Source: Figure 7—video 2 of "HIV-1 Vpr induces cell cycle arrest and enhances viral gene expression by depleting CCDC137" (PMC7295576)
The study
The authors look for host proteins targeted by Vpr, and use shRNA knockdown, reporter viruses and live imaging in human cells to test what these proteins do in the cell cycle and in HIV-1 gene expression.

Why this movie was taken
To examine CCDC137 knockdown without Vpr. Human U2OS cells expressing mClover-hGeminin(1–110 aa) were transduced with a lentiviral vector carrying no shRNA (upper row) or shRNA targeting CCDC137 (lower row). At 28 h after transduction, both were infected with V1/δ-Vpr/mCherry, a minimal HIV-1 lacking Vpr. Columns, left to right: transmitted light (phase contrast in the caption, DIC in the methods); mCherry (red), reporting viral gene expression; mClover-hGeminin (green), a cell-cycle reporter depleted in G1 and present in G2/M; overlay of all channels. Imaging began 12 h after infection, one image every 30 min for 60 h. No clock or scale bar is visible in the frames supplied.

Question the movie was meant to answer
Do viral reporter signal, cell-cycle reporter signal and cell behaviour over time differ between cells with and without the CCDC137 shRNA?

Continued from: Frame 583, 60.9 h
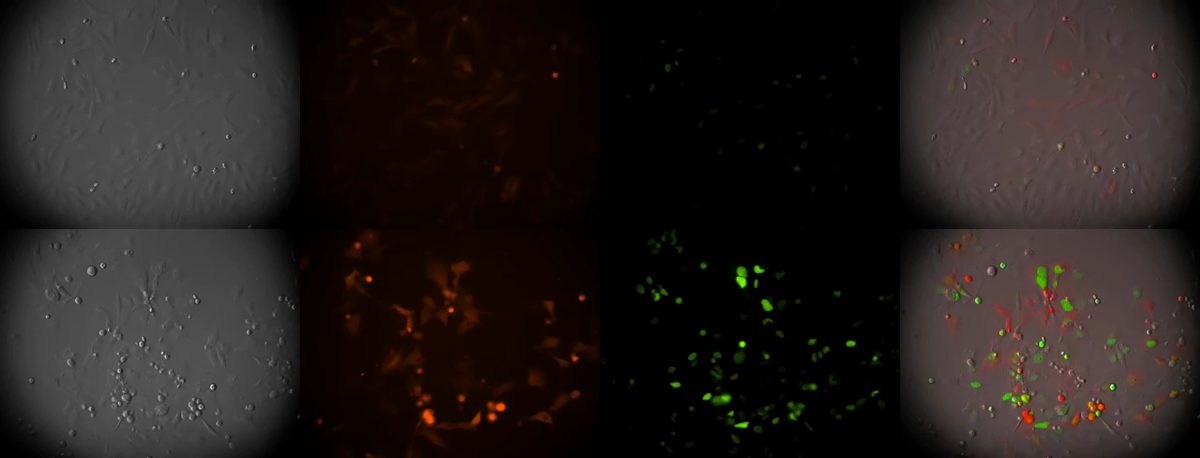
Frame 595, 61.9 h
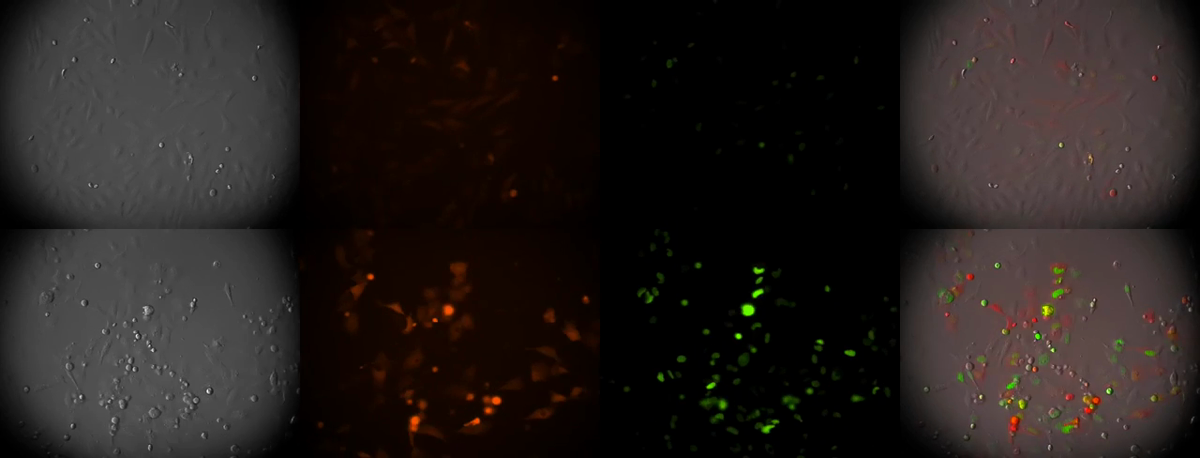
The knockdown's pile-up still lets some cells attempt mitosis, now visible in one of the large central cells. Its two adjacent geminin-filled nuclei persist until 61.1 h. By 61.4 h they are gone and one very bright geminin-positive sphere lies about three nuclear lengths away, matched by a large round, mCherry-positive cell. This fits a binucleate cell rounding up as its nuclear envelopes break down and geminin spreads through the cytoplasm. The distance leaves room for death with contraction, or for a loose cell drifting in. The sphere keeps its geminin and does not divide by 61.9 h, but half an hour is still normal for early mitosis.

A neighbouring nucleus narrows without losing geminin, probably during migration. The compact body that rounded by 60.4 h remains bright and undivided. Proviral expression stays strong in spread knockdown cells.

In the control, the cell that had been round since 44.3 h breaks into a cluster of small fragments at 61.4 h and collapses to an irregular body by 61.9 h. About 17 h of rounding thus ends in death and not division, so a prolonged mitotic arrest, or at least prolonged rounding, can kill cells without the shRNA. The small geminin-bright ball persists unchanged; mCherry remains weak apart from a few compact round cells.

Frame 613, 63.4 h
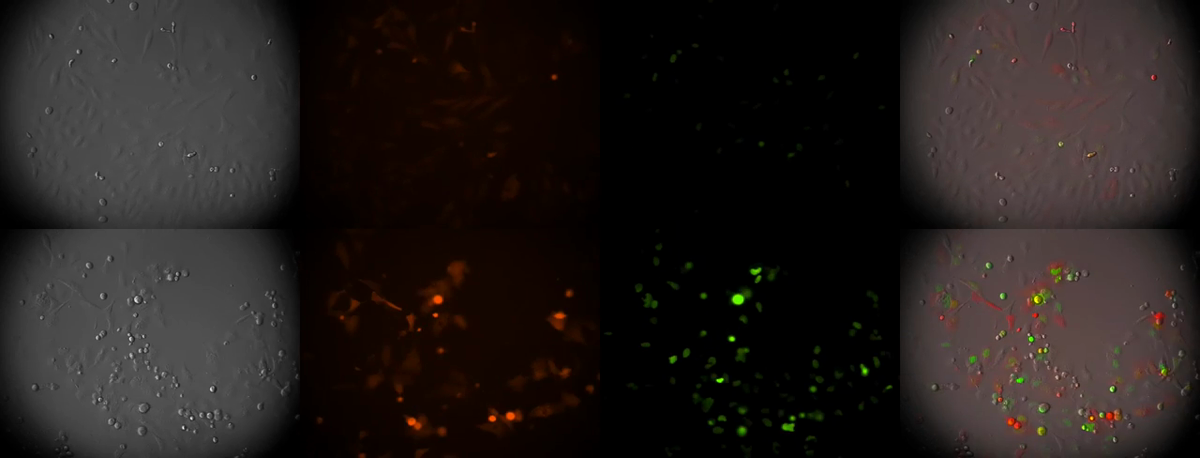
The large central knockdown cell probably cannot finish mitosis. It has stayed a bright sphere with geminin and mCherry from 61.4 to 63.4 h, about two hours. Most control cells I followed divided after half an hour to an hour and a half of rounding, although one stayed round for about 17 h before fragmenting, so stalled mitosis before APC/C activation now looks likelier than normal early mitosis, with dying contraction still possible. A neighbouring geminin-positive cell rounds beside it by 62.4 h carrying both reporters, presses against it at 62.9-63.2 h, and is only a dim, diffuse patch at 63.4 h. The bodies began as separate cells, so they are not a dividing pair; the second may then have exited mitosis, detached or died.

A control cell gives the contrast: a compact mCherry-positive cell becomes two smaller bodies at 62.4 h, then broad, dim mCherry patches by 62.9 h, as daughters that divided and flattened. Its dimming on spreading supports contraction as a source of mCherry brightness.

Spread knockdown cells keep reshaping and expressing provirus, and the geminin-positive pile-up persists.

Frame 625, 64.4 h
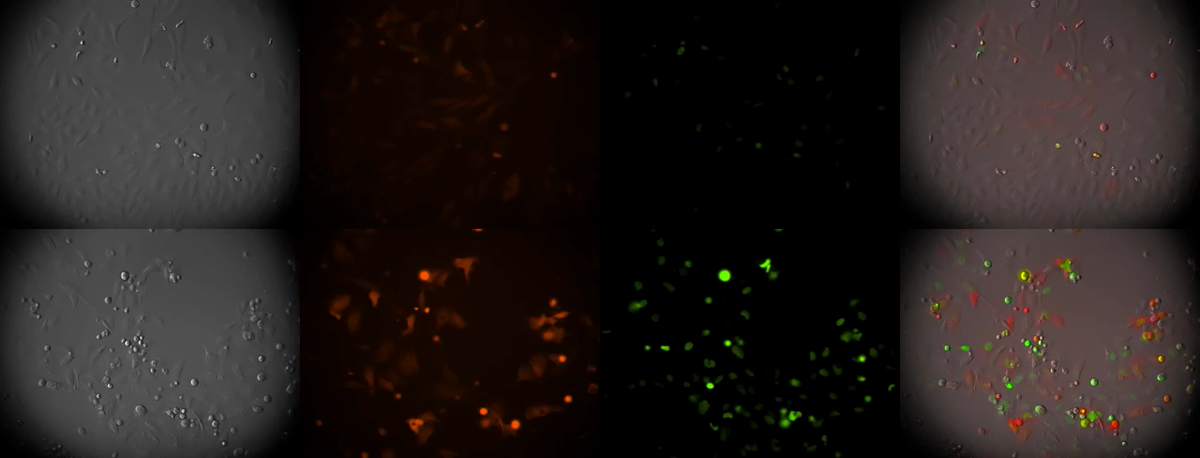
The large central knockdown cell is now about three hours into rounding. It keeps both reporters and shows no division plane, so APC/C-driven exit looks increasingly unlikely; stalled mitosis or an intact dying cell fits best. The second body beside it leaves only a dim, diffuse geminin patch at 63.4 h, gone by 63.9 h, so that cell probably lost its geminin, through mitotic exit or death, or drifted away.

Other held cells keep attempting the transition. A curved, geminin-bright nucleus becomes compact by 63.9 h, and a faint, elongated one appears replaced by a small, bright round body; both persist to 64.4 h, consistent with early mitosis or dying contraction.

Several spread mCherry-positive knockdown cells give way to compact round bodies by 64.4 h, continuing the rounding. One bright round pair instead becomes a broader, dimmer patch, so some infected cells may re-spread. In the control, one mCherry-positive round cell without clear geminin appears at 64.4 h; overall expression stays weak.

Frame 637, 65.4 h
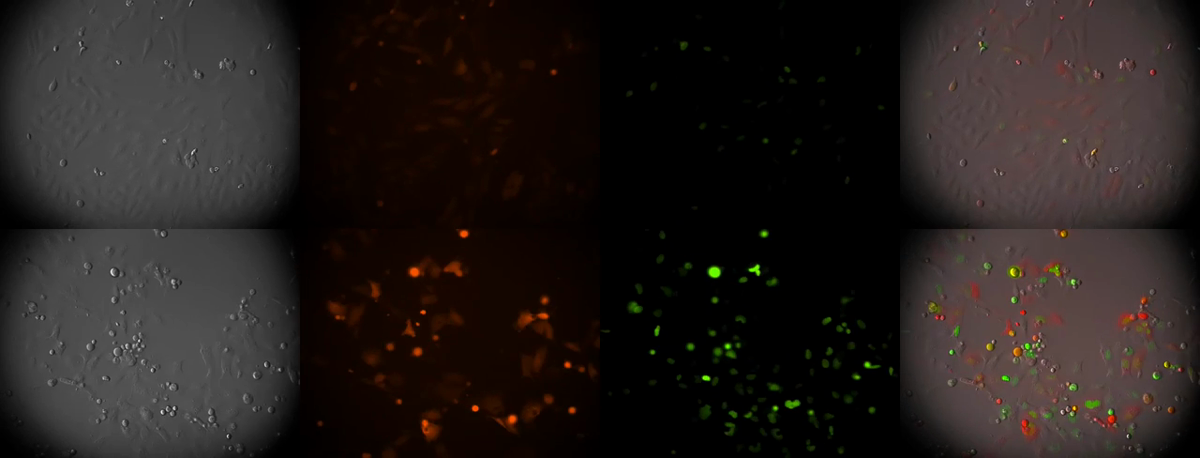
The large central knockdown cell remains held in rounding, now for about four hours. It still carries geminin and mCherry and shows no division plane, which further favours a mitotic stall or an intact dying cell over completion of mitosis.

Other infected knockdown cells keep contracting. Beside an elongated mCherry-positive cell, a short rod-like body at 64.9 h becomes a sphere by 65.4 h, and a second cell nearby, spread with nuclear geminin at 64.9 h, rounds up at the same time. Geminin accompanies both, so mitotic entry before APC/C activation is plausible, though dying contraction is too. The round cell bright for both reporters near the field edge was already partly visible, so it moved in and did not newly switch on provirus.

Not every held cell rounds: a branched, geminin-bright cell extends a tail by 64.9 h and retracts it by 65.4 h while still expressing mCherry, so it remains motile.

In the control, the mCherry-positive cell that was round at 64.4 h gives way on the spot to a broad, dim patch by 64.9 h and to two faint patches by 65.4 h, as expected of a cell that divided and flattened. Expression elsewhere stays weak.

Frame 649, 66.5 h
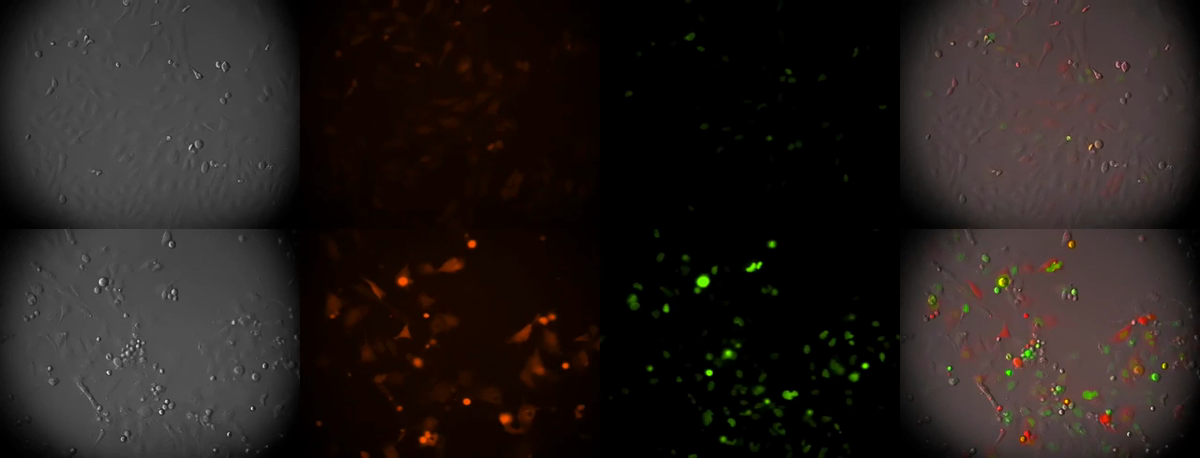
The large central knockdown cell has now been rounded for about five hours. It still holds geminin and mCherry and has no division plane, so it shows no sign of mitotic exit. Its intact, bright outline does not separate a mitotic stall from a slowly dying cell.

The two smaller cells that rounded with both reporters by 65.4 h now part ways. One becomes two bodies with little geminin at 65.9 h, and these have given way to spread, faintly mCherry-positive cells by 66.5 h, so an infected knockdown cell can still divide this late. The other stays a single sphere whose geminin fades while its mCherry remains, as expected if APC/C acts without cytokinesis.

Other geminin-positive cells stay active. One rod-like nucleus becomes tapered by 65.9 h and is a plump oval in a new place by 66.5 h, consistent with migration. The branched geminin-bright body straightens into two or three linked lobes but never loses signal, suggesting a deformed or multilobed nucleus, or adjacent nuclei. Spread cells elongate and keep expressing provirus strongly.

In the control, a bright round mCherry-positive cell disappears and expression elsewhere stays weak. Geminin-positive nuclei become more numerous, about 14 against 7 at 63 h, as in ongoing cycling, but remain far fewer and dimmer than in the knockdown.

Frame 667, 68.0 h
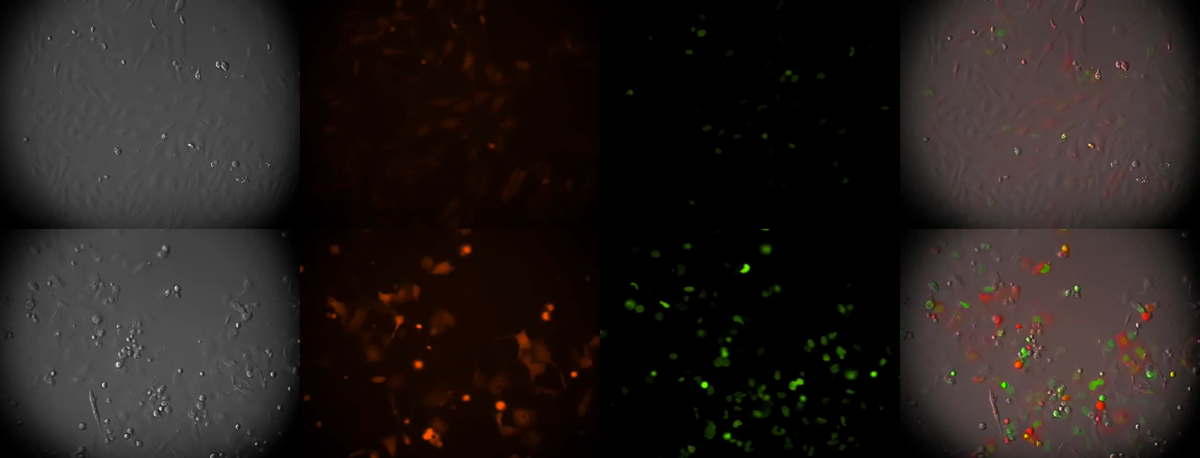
The large central knockdown cell finally loses its rounded, geminin-positive state after nearly six hours. It is still a bright sphere at 67.2 h; by 67.5 h the sphere has gone, and a dim, diffuse geminin cloud lies a short distance away, itself gone by 68.0 h. A rough, refractile round body without bright reporter signal sits at the cloud's edge and persists to 68.0 h, and I see no pair of daughters. Simultaneous loss of compact geminin and mCherry, with a ghost-like body left behind, probably means death with rupture. Late APC/C activation with re-spreading remains possible, because broad, dim mCherry patches also appear nearby. The stall reading therefore holds, but the cell probably did not finish mitosis.

The rest of the pile-up persists. The linked, lobed geminin-bright nucleus folds into a compact crescent by 67.5 h without losing signal, favouring one deformable nucleus over division, while a neighbouring rod-shaped nucleus also stays positive. Spread infected cells extend long processes and keep expressing provirus, as the round mCherry-positive pair beside them stays unspread. Control mCherry remains weak; about 15 control nuclei hold dim geminin, far fewer than in the knockdown.

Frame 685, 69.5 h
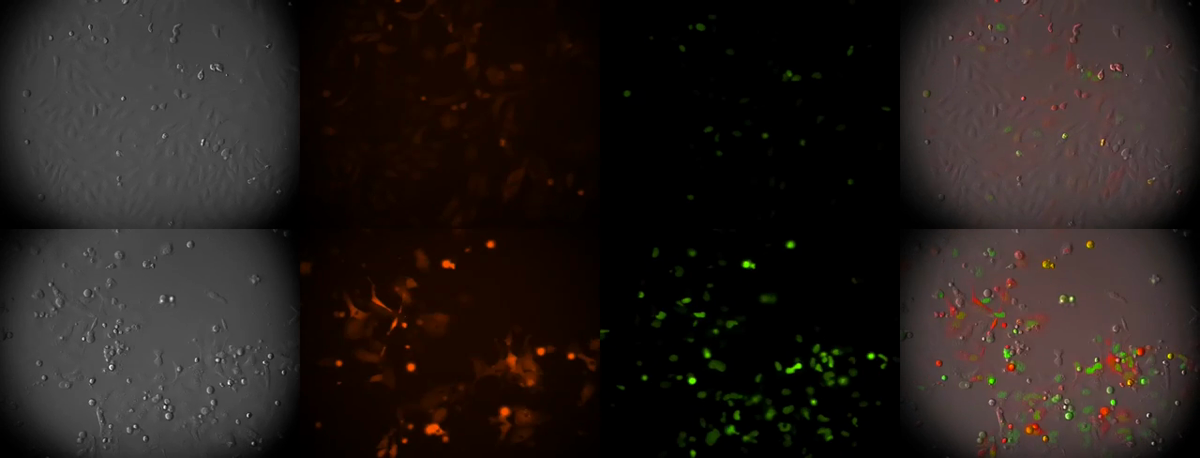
Another held knockdown cell attempts to leave the S/G2/M pile-up. It is the cell whose lobed, geminin-bright nucleus folded into a crescent. At 68.5 h it is still spread with its geminin compacted; by 69.0 h it has contracted into a sphere bright for both reporters. Rounding within one imaging step fits mitotic entry before APC/C activation. By 69.5 h a small lobe carrying mCherry protrudes while geminin persists. That makes completed division unlikely and suggests blebbing in a stalled or dying cell, or contact with a small neighbour. Its abrupt mCherry rise probably reflects contraction, not a burst of viral transcription.

The control shows the same transition completed. Two spread mCherry-positive cells with faint nuclear geminin round up by 69.0 h, and each is two geminin-negative daughters by 69.5 h. Cells expressing the Vpr-deficient provirus thus divide promptly when CCDC137 is not targeted, and their mCherry also brightens briefly as they round.

Spread infected knockdown cells stretch into long, branched shapes while still expressing provirus, so they remain alive and motile. The round mCherry-positive pair separates and drifts without spreading, as loose cells would. Overall control mCherry stays weak, with far fewer geminin-positive nuclei than in the knockdown.

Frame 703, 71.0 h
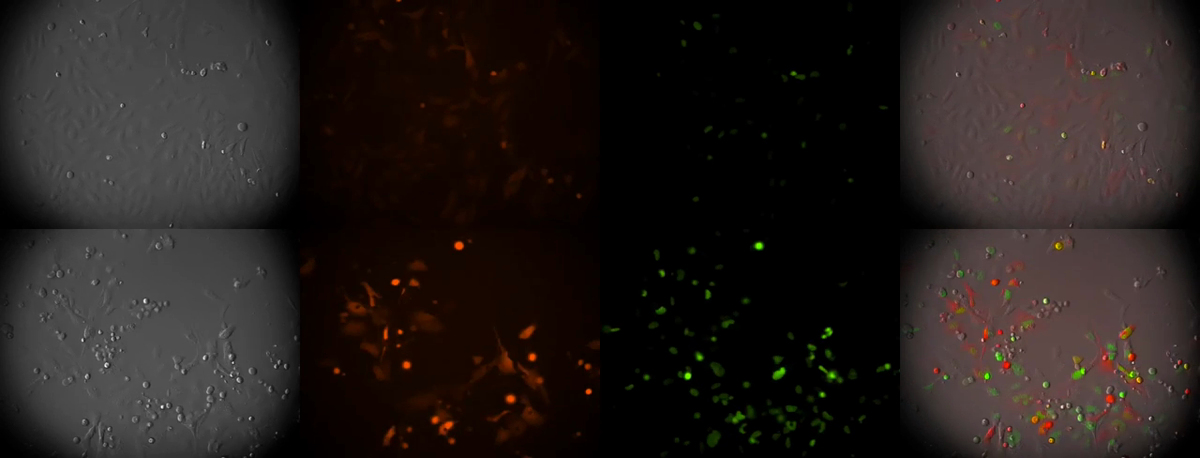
The knockdown cell that rounded by 69.0 h is still held. It loses its small mCherry lobe by 70.0 h but remains one sphere, bright for geminin and mCherry, to 71.0 h. A lobe that comes and goes while geminin persists fits a bleb or a touching neighbour, not cytokinesis. About two hours of rounding favours a mitotic stall before APC/C activation. The sphere's slow drift also suggests weak attachment, so early death remains possible. A nearby round cell with both reporters is gone by 70.0 h, probably through detachment.

A control cell that rounded with geminin at the same time, by 69.0 h, keeps it to 70.0 h and then splits into two bodies with less geminin at 70.5 h, which re-spread by 71.0 h. About an hour and a half from rounding to division sets the contrast with the undivided knockdown sphere.

Spread infected cells remain motile. A crowded mCherry-positive group resolves into separate cells with long processes by 70.0 h. One then appears to retract its process into a plump, geminin-positive oval by 71.0 h, either migrating or beginning to round. The knockdown's S/G2/M pile-up persists, while the control holds about 15 geminin-positive nuclei, fewer and dimmer, and weak mCherry.

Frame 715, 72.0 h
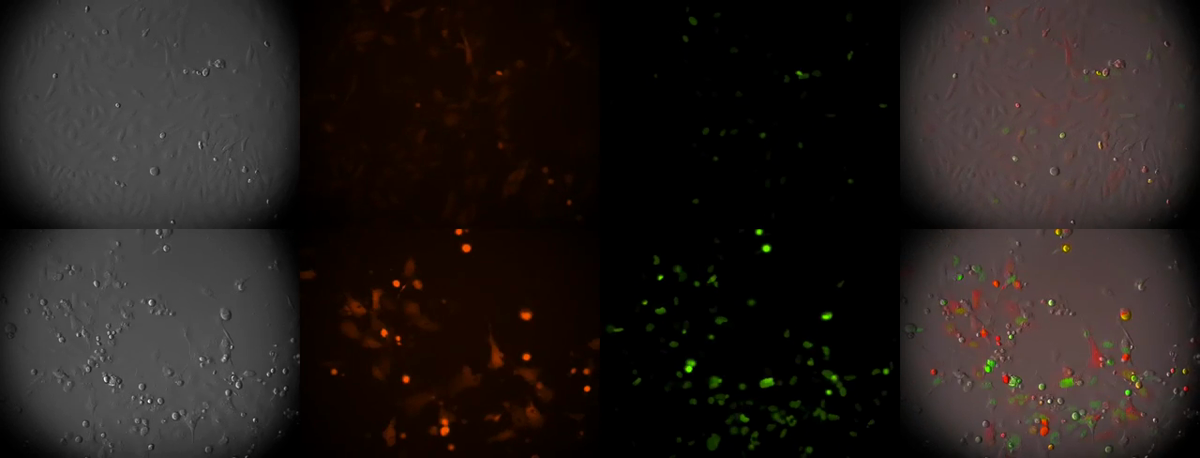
Another geminin-positive knockdown cell begins to round as the recording ends, so the S/G2/M pile-up still feeds cells toward mitosis or death. The plump oval I flagged at 71.0 h becomes a sphere by 71.5 h and keeps geminin and mCherry to 72.0 h, so it was contracting rather than migrating. Early mitosis fits, but half an hour cannot show whether it would divide. The sphere held since 69.0 h keeps both reporters undivided, now about three hours on, which strengthens the stall-or-dying reading; a second double-positive sphere enters from the field edge.

A narrow mCherry-positive cell rounds by 72.0 h, while a dim rounded one gives way to a broad patch, perhaps re-spreading. The control lacks this build-up: one large cell, round with weak geminin at 71.0 h, is two geminin-negative daughters by 71.5 h and has flattened by 72.0 h, when another control cell is round without clear geminin.

Over 60 h, CCDC137 shRNA alone, without Vpr, accompanies S/G2/M accumulation, failing mitoses, rounding and stronger proviral expression, although some knockdown cells still divide. Whether the expression follows from the cell-cycle delay remains unresolved.

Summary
U2OS cells normally degrade mClover-hGeminin at mitotic exit through APC/C and rebuild it in S/G2; mCherry reports expression of the Vpr-deficient provirus. At 12 h both populations had mostly geminin-dark, attached cells and no clear mCherry. From about 14 h, knockdown nuclei accumulated geminin, reaching about 50 clearly positive by 26 h against fewer than 10 in the control, and the pile-up then persisted at about 40-65 to 72 h. It was a delay before it was a failure: knockdown cells, some mCherry-positive, rounded and divided repeatedly until about 41 h and occasionally later (49, 58 and 66 h). From about 32 h, more rounded knockdown cells failed: some stayed round with geminin for hours, some lost geminin while keeping mCherry and never divided, and some fragmented. Proviral expression rose mostly after 23 h, partly because both reporters brightened everywhere at 22-25 h, and stayed strong in spread knockdown cells. Control cells, including mCherry-positive ones, kept dividing, usually after 0.5-1.5 h of rounding. Late in the movie control geminin nuclei rose to about 15 and weak mCherry became widespread. By 60-72 h the control was a dense spread layer, whereas the initially more crowded knockdown had gaps and many loose round cells.

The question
Yes: all three readouts differ. At 48.8, 59.9, 65.4 and 72.0 h the knockdown has many more bright geminin nuclei, brighter mCherry and more rounded cells. mCherry-bright area is roughly 13-fold larger at 36 h and 5-fold larger at 70 h (10% against 2% of the field). The movie supports CCDC137 depletion causing G2/M-like delay and raising HIV-1 expression without Vpr. In the study's companion movie without virus, the same shRNA also builds up geminin nuclei (from 1 to about 35-55, control 2-7), so infection is not needed. However, geminin cannot separate S from G2, knockdown is not measured, starting density differs, one field represents each condition, and the control vector carries no shRNA, so off-target effects remain possible. Whether viral expression follows from the delay is unresolved.

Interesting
1. Two large knockdown nuclei lay apart in one elongated cell, abutted by about 41 h and stayed geminin-positive until about 61 h, so that cell was probably binucleate, perhaps after failed cytokinesis. Large nuclei are not unique to the knockdown: one control nucleus stayed positive for about a day and then its cell completed mitosis at 59 h. Test with DNA content, EdU and a membrane marker.

2. Failed mitoses seem to end in two ways. Some spheres lose geminin but keep mCherry and do not divide, as in slippage; the sphere held from 61.4 to about 67.5 h loses both, as in rupture. One control cell was also round for 17 h before fragmenting, so the difference is one of frequency. Moderately sure of durations, unsure of fates. Test with H2B and cyclin B1 imaging plus a caspase reporter, with and without an Mps1 inhibitor.

3. mCherry and geminin brightness do not match cell by cell in the knockdown, and many control cells become only weakly mCherry-positive. CCDC137 loss may therefore raise output per provirus, partly independently of cell-cycle state. Tentative, because rounding concentrates mCherry and APC/C erases geminin. Test by tracking single cells, measuring integrated copies and viral RNA, arresting control cells in G2, and rescuing with shRNA-resistant CCDC137.

